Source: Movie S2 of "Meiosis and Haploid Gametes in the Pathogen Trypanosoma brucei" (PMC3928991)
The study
The authors look at Trypanosoma brucei, the parasite of African sleeping sickness, taken from the salivary glands of infected tsetse flies, and ask whether and how these cells mate.

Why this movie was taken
Flies were infected separately with a red (RFP) or a green (GFP) fluorescent clone of a mating-compatible pair (J10 RFP/1738 GFP or F1G2/F1R1; which pair is not stated). Salivary glands were dissected at 21 days, and the spilled-out trypanosomes were mixed and filmed alive in a microslide capillary. Both proteins are cytoplasmic, so colour tells which parent a cell came from; both colours within one cell would mean mixed cytoplasm. One field, shown in successive modes: phase contrast, red and green together through a triple-pass filter, phase contrast again, then red and green images separately. No DNA stain is mentioned. Frame interval and scale are not given.

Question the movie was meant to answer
How do trypanosomes of the two colours behave towards each other after mixing, and what do the cells look like?

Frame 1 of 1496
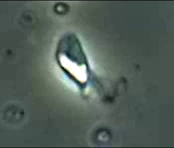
Trypanosoma brucei completes its development in the tsetse salivary glands, where attached epimastigotes multiply and yield the free metacyclics that infect mammals. Genetic crosses show that mating also happens in the glands but is not obligatory. Other work describes meiosis-specific proteins in some gland cells, and small pear-shaped cells with a long free flagellum that are the proposed haploid gametes. Each trypanosome carries one flagellum, or two when preparing to divide, and its beat drives both swimming and contact with other cells. Here the two parental clones make cytoplasmic RFP or GFP, so the mixture can show whether unlike cells seek each other, adhere, or share cytoplasm.

At this moment a compact, broad body or tight cluster tapers toward one end, where a thin, curved process, probably one or more flagella, extends into the medium. The stout outline differs from a slender, elongated trypanosome and would fit gamete-like cells pressed together, but one thick or rounded cell is also possible. The intensely bright part is probably phase halo from thick or overlapping cell bodies, so it says nothing about fluorescence. Phase contrast cannot reveal parentage, and one frame cannot show beating, so neither pairing nor fusion is established yet.

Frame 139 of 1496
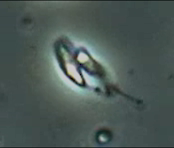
The compact body resolves into what look like two trypanosomes, held together while their flagella keep working. As early as frame 49 the group opens into a V with a gap between two tapering ends, and from frame 93 two elongated bodies lie side by side more lastingly. They stay in contact or overlap further back as the whole group twists. At the tapering end two thin strands can be told apart at times (frame 28), and the flagella whip from curled to nearly straight. Each body probably tapers toward its own flagellum, so the beating would pull and roll the joined cells. The gap comes and goes as the group turns, so it may reflect viewing angle rather than cells pulling apart. The bright patches change shape with each turn, supporting an optical origin.

A single thick cell now seems less likely. Contact that survives this tugging suggests real adhesion, as expected of paired gametes. A dividing trypanosome could look similar, though, because its furrow runs from the anterior end backward and leaves the daughters joined posteriorly, with two flagella. Parentage, and any shared cytoplasm, must await the fluorescence.

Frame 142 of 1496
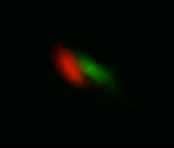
The pair is one trypanosome from each parental clone: RFP fills one body and GFP fills the other, in the same side-by-side arrangement seen by phase contrast. This rules out the dividing-cell alternative I raised, because sisters would inherit the same fluorescent protein. The parents grew in separate flies, so these cells must have met and joined after mixing, as gametes would. One pair cannot show that unlike partners are preferred, however. In other mixtures of gland trypanosomes, cells of the same clone paired just as readily, but rarely exchanged cytoplasm [PMC3936861]. Chance sticking also remains possible.

Their cytoplasms still look separate. Each protein stays largely in its own body, and the narrow overlap where they touch is no more than expected from blur and stacked cells. No wide opening has therefore let the two contents even out. A narrow or very recent bridge is not excluded: when procyclic trypanosomes join their flagellar membranes, GFP takes two to three minutes to even out between the cells [PMC4870996]. Faint GFP signal trails toward the flagellar end, suggesting that the GFP cell's anterior extends that way.

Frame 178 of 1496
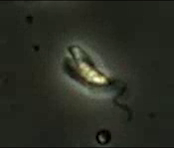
The RFP and GFP trypanosomes stay bound while flagellar beating keeps rolling the pair, and their cytoplasms still appear unmixed. Through frame 151 the RFP and GFP bodies lie side by side, each nearly free of the other's signal. Both signals then seem to coincide along much of the GFP body (frames 154–163), but some transmitted light is getting through in these frames and tints the phase-bright body, so this is poor evidence of overlap and none of mixing. When the field is dark again, at frames 166–169, an RFP body and a GFP body are plain once more. Cytoplasm that had mixed through a wide opening could not sort itself out like this. A second mixed stripe, lying between RFP and GFP edges at the end of the fluorescence, is probably overlap or movement during exposure. A third cell is possible, but phase contrast now shows only two blunt ends.

Those ends are separated by a cleft and lie opposite the wavy free flagellum, so they are probably the posteriors. I earlier placed the contact toward the rear, but this view puts it nearer the flagellar end. That would suit gametes held by their flagella or anterior bodies, although one projection cannot locate the attachment exactly.

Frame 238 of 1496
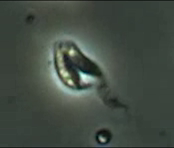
The two trypanosomes remain separate bodies bound as a pair, and their flagella beat fast enough to blur while the pair rolls. When it turns flat, both posterior ends stand free across a cleft, and a second gap opens between the tapering anterior bodies. Between these gaps the flanks appear to meet at mid-body, and ahead of them the flagella repeatedly run together into one dark, blurred bundle. At frame 226 the anterior tips stand apart, each drawn toward its own thin strand. The anterior bodies themselves are therefore unlikely to hold the pair.

Two holds remain: the flanks and the flagella. In other mixtures, gland-derived gametes pair by intertwining their long flagella with the bodies close together [PMC3936861], and the shared bundle here would suit that. The flanks may only lie close, since a projection cannot tell touching from overlap.

The posterior cleft is nearly lost by the end of the interval, but it also vanished and returned earlier as the pair rolled, so this is probably a change of view rather than fusion there. The short, broad bodies would suit the proposed gametes. Phase contrast cannot show whether RFP or GFP has begun to cross.

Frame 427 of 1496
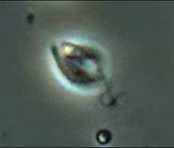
The two trypanosomes remain two cells held together, and their flagella keep working without carrying the pair away. The posterior cleft reopens repeatedly after closing from view, which supports my reading that its earlier loss came from rolling, not fusion. In the flattest views a narrow seam can be followed forward from that cleft almost to the gap between the anterior bodies. The flanks may therefore only lie close together. At times the anterior bodies already spread into a V (frames 322 and 370), with thin strands crossing the space ahead of them, so entangled flagella could provide much of the hold.

The flagella change from a broad blur to loops and a curled tangle. At frame 334 a loop at one cell's tip and a separate curved strand suggest two flagella bending independently. Uncoordinated beats would probably twist the pair instead of propelling it, although light sticking to the glass could also hold it in place. The persistent seam argues against broad fusion, but a narrow cytoplasmic bridge would be invisible in phase contrast.

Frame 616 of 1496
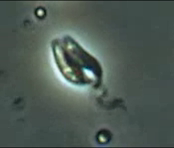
The two trypanosomes now splay their anterior bodies apart, and each can be seen tapering into its own flagellum. The splaying recurs through the interval and is widest around frames 484 and 508. Each time, one flagellum leaves its cell tip and curves forward while its partner's makes a separate loop, and the two run on toward the same dark tangle ahead (frames 484 and 532). The anterior ends are close together again at the end. One visible flagellum per cell fits the proposed gametes and gives no sign that either partner is preparing to divide.

Strands that part at their bases yet meet further out suggest that the flagella are joined or intertwined distally. A distal hold of this kind would let the anterior bodies spread without freeing the cells. The bodies also stay together or overlapping further back, so body contact may add to it, and this view cannot rank the two. The posterior ends narrow to a point, with a hint of two tips, and then part again, so they had probably only overlapped. Alternating anterior and posterior gaps suggest rolling plus some flexing. Nothing shows fusion progressing, and phase contrast cannot exclude a small bridge.

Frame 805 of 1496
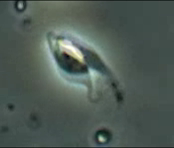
The two trypanosomes now swing about each other like loosely hinged blades, so their attachment leaves the bodies free to turn and is not a long sealed flank. At least four times their anterior bodies spread into a wide V (around frames 628, 683, 724 and 770), and between these they return side by side with the posterior cleft open and a seam running forward. By the end the bodies cross again, partly out of focus. The apparent posterior join in the V views is therefore overlap, at least at the tips.

The flagella stay linked through this swinging. As the tips move apart, a pale loop leaves one and a second strand leaves the other, and both repeatedly run to one dark tangle (clearest at frames 652, 676 and 784). Flagella intertwined beyond their bases would account for a pair that holds while the anterior ends are far apart, and paired gametes elsewhere are joined in this way [PMC3936861]. Contact between the bodies, around or behind mid-body where they cross, may help, but crossing alone would look similar. The beating flagella probably supply the force that spreads and rolls the cells. Stickiness or a narrow cytoplasmic bridge would look alike here. Neither body visibly merges into the other.

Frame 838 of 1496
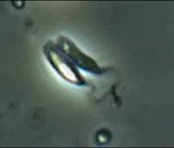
The two trypanosomes go through another full roll within this short interval without separating or merging. Crossed bodies swing out side by side, cross again, and reopen with the posterior cleft and the gap between the anterior bodies both in view. Such rapid reversal means the crossing is overlap; any contact between the bodies would lie between the two gaps, around or behind mid-body. Both cells keep their broad shape and a continuous seam.

The flagella give the clearest view yet of a distal link. At frame 808 and again at the end, a short process leaves one anterior tip and a thin loop leaves the other, and the loop runs into a thicker dark strand ahead. Part of the other flagellum probably lies in that strand too, so the two are probably entwined or stuck together distally while their bases stay apart. This arrangement keeps returning after the pair rolls, which chance crossing in one view would not readily explain. Flagellar adhesion could act alone or with body contact.

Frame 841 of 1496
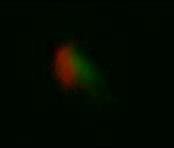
The RFP and GFP trypanosomes still hold largely separate cytoplasms after the long phase-contrast stretch of bending and rolling. RFP fills one broad body, while the outer side of its partner carries GFP with little or no RFP, much as in the first fluorescence views. An early, wide bridge between the cells is therefore unlikely. How strongly this excludes a narrow one depends on the elapsed time, which is not given: GFP needs two to three minutes to even out between procyclic trypanosomes joined by their flagellar membranes [PMC4870996]. The partners seem to be firmly attached without broad fusion, either still before it or stalled.

A mixed band lies where the bodies meet, probably from overlap and blur as they roll. Parts of the RFP body also have a slightly mixed tint. That could be the GFP cell lying across it, light leaking between channels, or a little transferred GFP, and this dim view cannot distinguish them. Weak RFP signal also trails toward the flagellar end, probably the RFP cell's tapering anterior, consistent with both partners facing the same way.

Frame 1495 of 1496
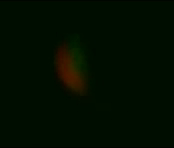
The RFP and GFP trypanosomes stay paired through this last, long interval, their flagella still beating, and no lasting exchange of cytoplasm can be seen. For a short while most of the GFP body also shows RFP (frames 850–868), but by 871–874 it stands out from the RFP body as almost pure GFP again. Cytoplasm that had mixed could not separate, so this was overlap as the cells rolled. Seen separately, GFP marks one narrow body (883–889). RFP marks one at frame 880, whereas a fainter second lobe at 877 and 916 is probably movement during exposure, though a little RFP in the partner would look similar.

In phase contrast (925–1471) the flagella give the best evidence of the hold. Two thin strands leave the anterior ends and join into one thicker strand that waves as a unit (frames 1009 and 1204–1246). The flagella are therefore probably intertwined or adhering along their outer parts, as in gamete pairs elsewhere [PMC3936861]. The bodies lie closely stacked, often with one posterior projecting past the other, probably the GFP cell's. Two outlines reappear at 1084, 1225 and 1372, so the compact views are not fusion. Late in the stretch the pair tilts, and one flagellum coils close to its cell while a loop forms ahead of the other.

The closing fluorescence (1474–1495) again shows an RFP body with a GFP body along its side. GFP is now dim, from bleaching or defocus, and a small transfer could be missed. In similar mixtures, cells with both proteins typically appeared within 10–30 minutes of mixing [PMC3936861], so this pair may be early or stalled in mating, or may not fuse at all.

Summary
In the tsetse salivary glands, *T. brucei* can mate as well as produce infective metacyclics, and flagellar beating can bring cells into contact. The film opens with two trypanosomes already attached (frames 1–139), so how they met is not seen. Fluorescence at frames 142–172 shows one RFP and one GFP parent. Because the parents grew in separate flies, they joined after mixing and are not dividing sisters. Through the first long phase-contrast stretch (175–838), beating flagella probably roll and flex the pair. The posterior cleft closes from view and reopens, and the anterior bodies repeatedly splay into a V (from frame 49; widest between 484 and 772), yet the cells stay together. In many of these views the two flagella leave separate tips and meet in one tangle. Fluorescence at 841–922 shows RFP and GFP still largely in separate bodies; the mixed signal over the GFP body at 850–868 clears by 871 and is overlap. A second phase-contrast stretch (925–1471) shows two strands joining into one thick, beating strand, with the bodies stacked closely. The last fluorescence (1474–1495) again shows two bodies, dimly. Adhesion without visible fusion fits an early or stalled mating, but a pair that never fuses, or chance sticking, remains possible.

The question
The movie answers partly. It shows that trypanosomes of unlike parentage can attach and stay attached under strong flagellar motion, probably with their flagella intertwined and their bodies close. The partners look broad and short-bodied, each tapering toward what appears to be one long free flagellum (best around frames 484, 838 and 1204), which fits the proposed gametes. Without a DNA stain, haploidy is not shown. It does not show preference for the other clone, because only one pair is filmed; in other work, same-clone and different-clone cells formed clusters alike, but cells with both proteins were rare in same-clone mixtures [PMC3936861]. Nor does it show fusion: no clear cytoplasmic exchange appears to frame 1495, though dim signal could hide a small transfer.

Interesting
First, both partners face the same way, with posterior ends together and flagella at the opposite end (frames 178, 838, 1225). A link through the flagella would bring the anterior ends together, although beating could align any stuck pair. I am fairly sure of the orientation, less of its cause. In Movie S3 of the study a pair linked by flagella lies end to end at some times and side by side at others, so alignment is not fixed. Scoring orientation over time in unlike, same-clone and incompatible pairs would test this.

Second, the flagella are probably held together distally while their bases stay apart (frames 532, 676, 838, 1204–1246). In Movie S3 the flagella keep a pair linked while the bodies stand apart, so flagellar contact can be enough. Flagellar adhesion could precede body fusion, as in *Chlamydomonas*. I am fairly confident of the distal link, less of whether it is adhesion, winding or membrane fusion. Procyclic trypanosomes can fuse flagellar membranes and swap cytoplasmic proteins without mating [PMC4870996], so even a cell with both colours would not by itself prove mating. A flagellar membrane marker or electron microscopy could decide.

Third, adhesion lasts without obvious cytoplasmic mixing, so attachment and fusion may be separable steps, as was inferred from same-clone mixtures [PMC3936861]. I am moderately sure that broad fusion is absent here. The fusion protein HAP2 is expressed in gland gametes and meiotic intermediates [PMC8113336], so deleting it should leave pairing intact but block mixing if it acts in the second step. Longer imaging and photobleaching one partner would also help.

